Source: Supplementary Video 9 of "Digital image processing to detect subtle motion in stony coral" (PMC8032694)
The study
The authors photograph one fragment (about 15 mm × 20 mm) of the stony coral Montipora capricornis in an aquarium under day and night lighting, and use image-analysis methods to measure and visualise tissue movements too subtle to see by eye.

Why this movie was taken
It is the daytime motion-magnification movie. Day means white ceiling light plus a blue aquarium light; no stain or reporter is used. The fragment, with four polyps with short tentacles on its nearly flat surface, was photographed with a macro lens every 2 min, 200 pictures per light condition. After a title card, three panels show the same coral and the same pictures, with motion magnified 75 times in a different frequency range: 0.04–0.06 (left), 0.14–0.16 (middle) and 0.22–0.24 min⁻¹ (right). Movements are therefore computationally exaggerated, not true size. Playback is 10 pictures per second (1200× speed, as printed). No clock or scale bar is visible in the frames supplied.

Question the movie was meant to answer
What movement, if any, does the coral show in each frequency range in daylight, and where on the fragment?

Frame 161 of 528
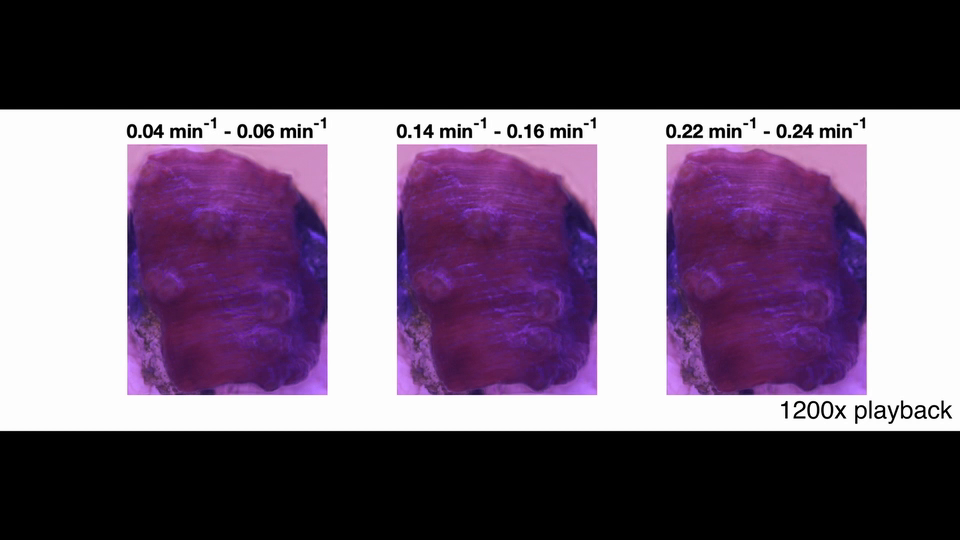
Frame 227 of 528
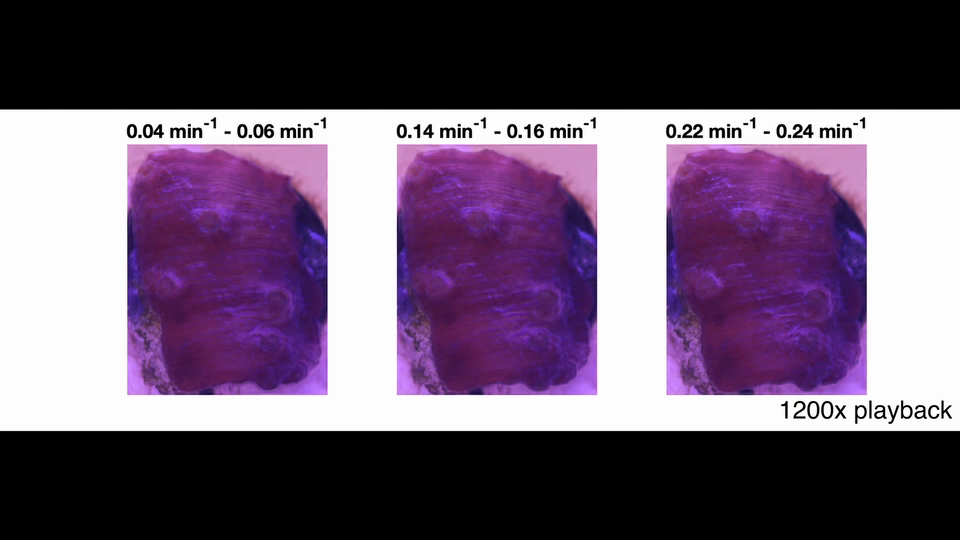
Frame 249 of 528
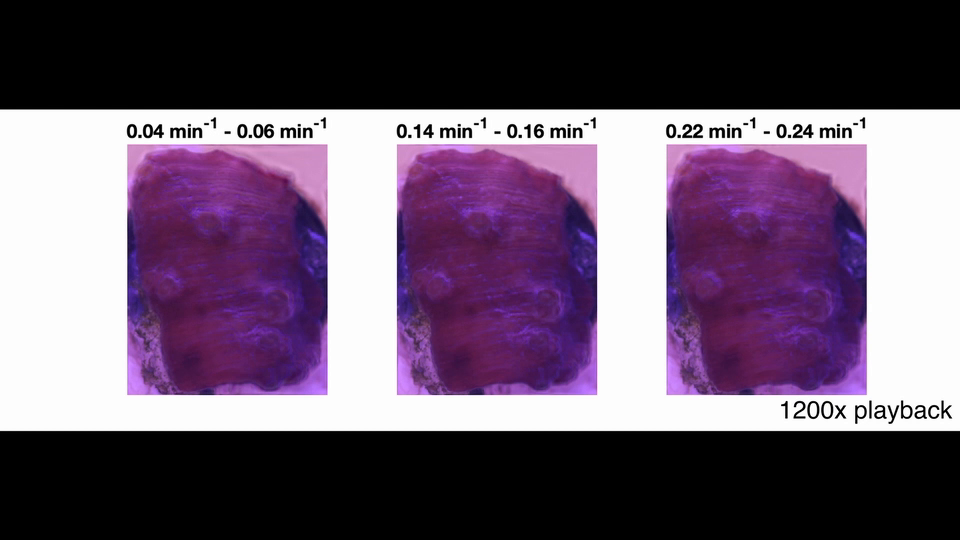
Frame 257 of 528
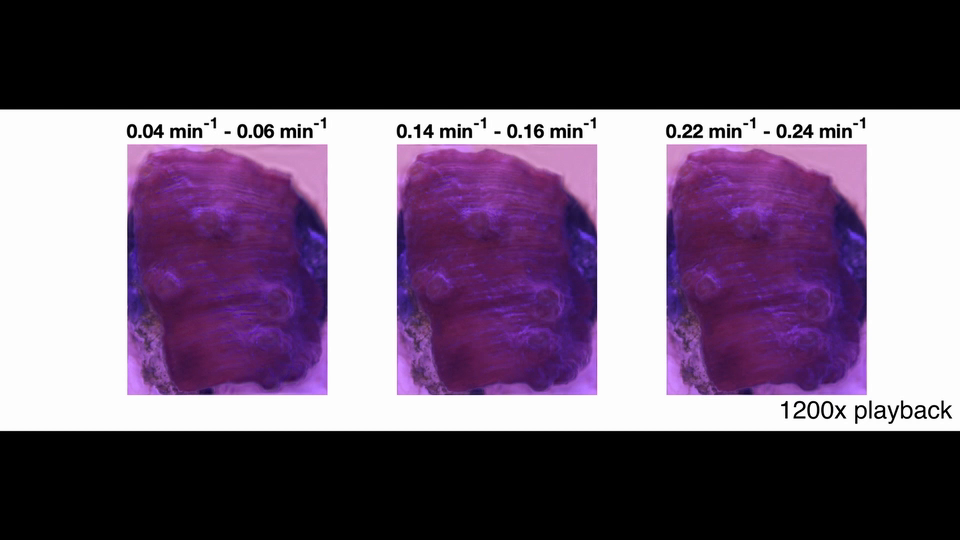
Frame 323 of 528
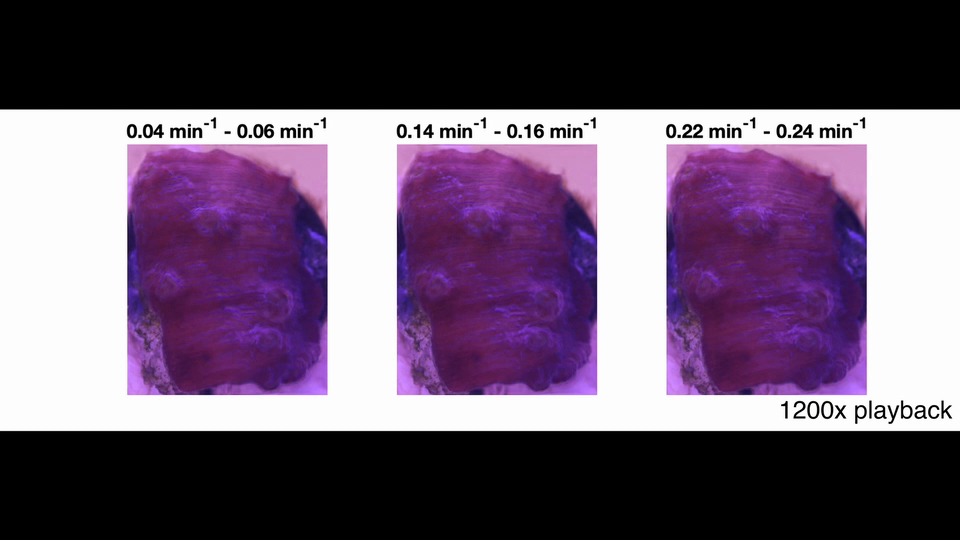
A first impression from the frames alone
The 2-minute sampling may miss most pulses, so their true rate could be much higher. Seen: eight pulse pictures among 200, never two in a row. Calculation: a pulse longer than 2 min would often fill two pictures, so eight single-picture events make a typical duration well above about 2.6 min unlikely. If pulses last much less than 2 min, the camera catches only a fraction of them. About 4% of pictures in the pulsed state would then mean roughly one pulse per 12 min if each lasts 30 s, or one per 4 min if each lasts 10 s; both durations are only examples. Inference: the irregular 16-98 min gaps may be a sampling product, and a regular faster rhythm could lie hidden. This weakens any claim that the colony is arrhythmic.

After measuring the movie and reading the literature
Brief coral pulses: how many are missed is unsettled
In one coral fragment all polyps flinched together in about 8 to 12 of 200 daytime pictures and never in two pictures running, so each flinch is shorter than about two and a half minutes and some may be missed, but nothing shows that most are missed or that a fast regular rhythm is hidden.

The decisive test, filming faster than one picture per two minutes, cannot be run on these data. The true pulse rate therefore stays unknown.

What is seen: in 8 of 8 pictures named by the first reader, all four polyps and a fifth spot at the upper left change together and are back near baseline one picture later. All eight appear in the unmagnified movie too. A rule requiring four of five spots gives 11 or 12 of 200 day pictures; 54 and 133 are weak. Twelve joint events occur in 200 night pictures. The reef around does not move, and debris leaves almost nothing in the next picture. The whole frame is slightly darker at some events, unexplained.

No event fills two pictures at any threshold from z>2 up; the loosest threshold gives up to three doubles. The detector would have seen doubles: an artificial second pulse was found after 9 of 9 real events at a third of normal size or larger. This supports the reader's bound of about 2.5-2.6 min, so some pulses may well be missed.

Whether most are missed is open. With 11 day events the gaps are more even than chance (shortest 16 min, CV 0.41, p=0.003), and simulated 10-30 s pulses every 3-9 min reproduce this in about 1% of runs. But this leans on the weak events. With only the strongest 7-10, the evenness is not significant (p=0.095-0.36), and the shortest-gap test ranges from 0.02 to 0.18. At night the gaps fall to 4 min and look random. The small residue after day pulses suggested a relaxation of about a minute, but the panels disagree and night does not confirm it.

A strict hidden clock is unlikely: simulated clocks folded cleanly even when aliased, the data did not. An irregular faster series remains possible. Cause, nerve conduction and outside triggers such as the heater are untested. All statements concern one fragment, one day run and one night run.

The source paper's text and Figures 1-5 contain no pulses, durations or time traces; its supplementary figures could be read only as captions. A later paper on the same species chose two-minute sampling because motion was found at 0-0.25 per min, which is simply the Nyquist band. That single-picture pulses exist shows this choice needs checking; this caution is what remains new.

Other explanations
1. Strictly clock-like fast rhythm: aliasing would still fold it into one narrow phase window. Day lists give 65-69 false positives (night 92-96), like random lists; 3 of 3 simulated strict clocks fold perfectly, and clocks with 2, 5 and 10% jitter give 4, 10 and 25. Likelihood 0.03. Missing or false weak events could blur the test.
2. Fast but irregular rhythm, most pulses missed by day: supported by the short-pulse bound; opposed only by the threshold-dependent spacing. 0.25. At night 0.4, since night gaps are compatible with chance.
3. Pulses near 2 min, nearly all caught, true interval about 35-45 min: fits day spacing best. 0.3 (overlaps the working view).
4. External trigger (thermostat heater, pump, debris or animals): untested; heater and pump are in Methods, moving debris is seen. 0.2 as pacemaker; does not change the duration bound.
5. Camera, codec or magnification artefact: opposed by unmagnified repeat, still reef and debris control; luminance dips at some events are unexplained. 0.03.

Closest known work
Nearest opened: PMC10030036 (passages read): same species, same 2 min camera, 105 days; quasi-periodic and nonstationary polyp morphology. It justifies 2 min by a 0-0.25 per min motion range taken from the source paper, which is the Nyquist band of 2 min sampling (circular: my inference). In the passages read it reports no brief joint pulses or durations. What is left as new: single-picture joint pulses in the source pictures and the bound of about 2.5 min. PMC8032694 (source, opened): same pictures, pulses not reported. PMC7287070 (opened, passages): Euphyllia polyps contract within 30 s of a peptide and stay contracted at least 60 min; induced, not spontaneous. PMC12377810 (title and abstract only): continuous rhythmic pulsation in pulsating corals. The nine searches run found no paper on undersampled spontaneous pulses in Montipora; older non-open literature was not searchable.

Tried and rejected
Root-mean-square difference per polyp: events mixed with slow single-polyp episodes. First alias search: trivial perfect fit at frequency zero, repeated without it. Relaxation time from the next-picture residue: inconsistent across panels and absent at night. My earlier strong claim that day spacing excludes most missed pulses: withdrawn after the threshold sweep. Supplementary figure images: could not be displayed.

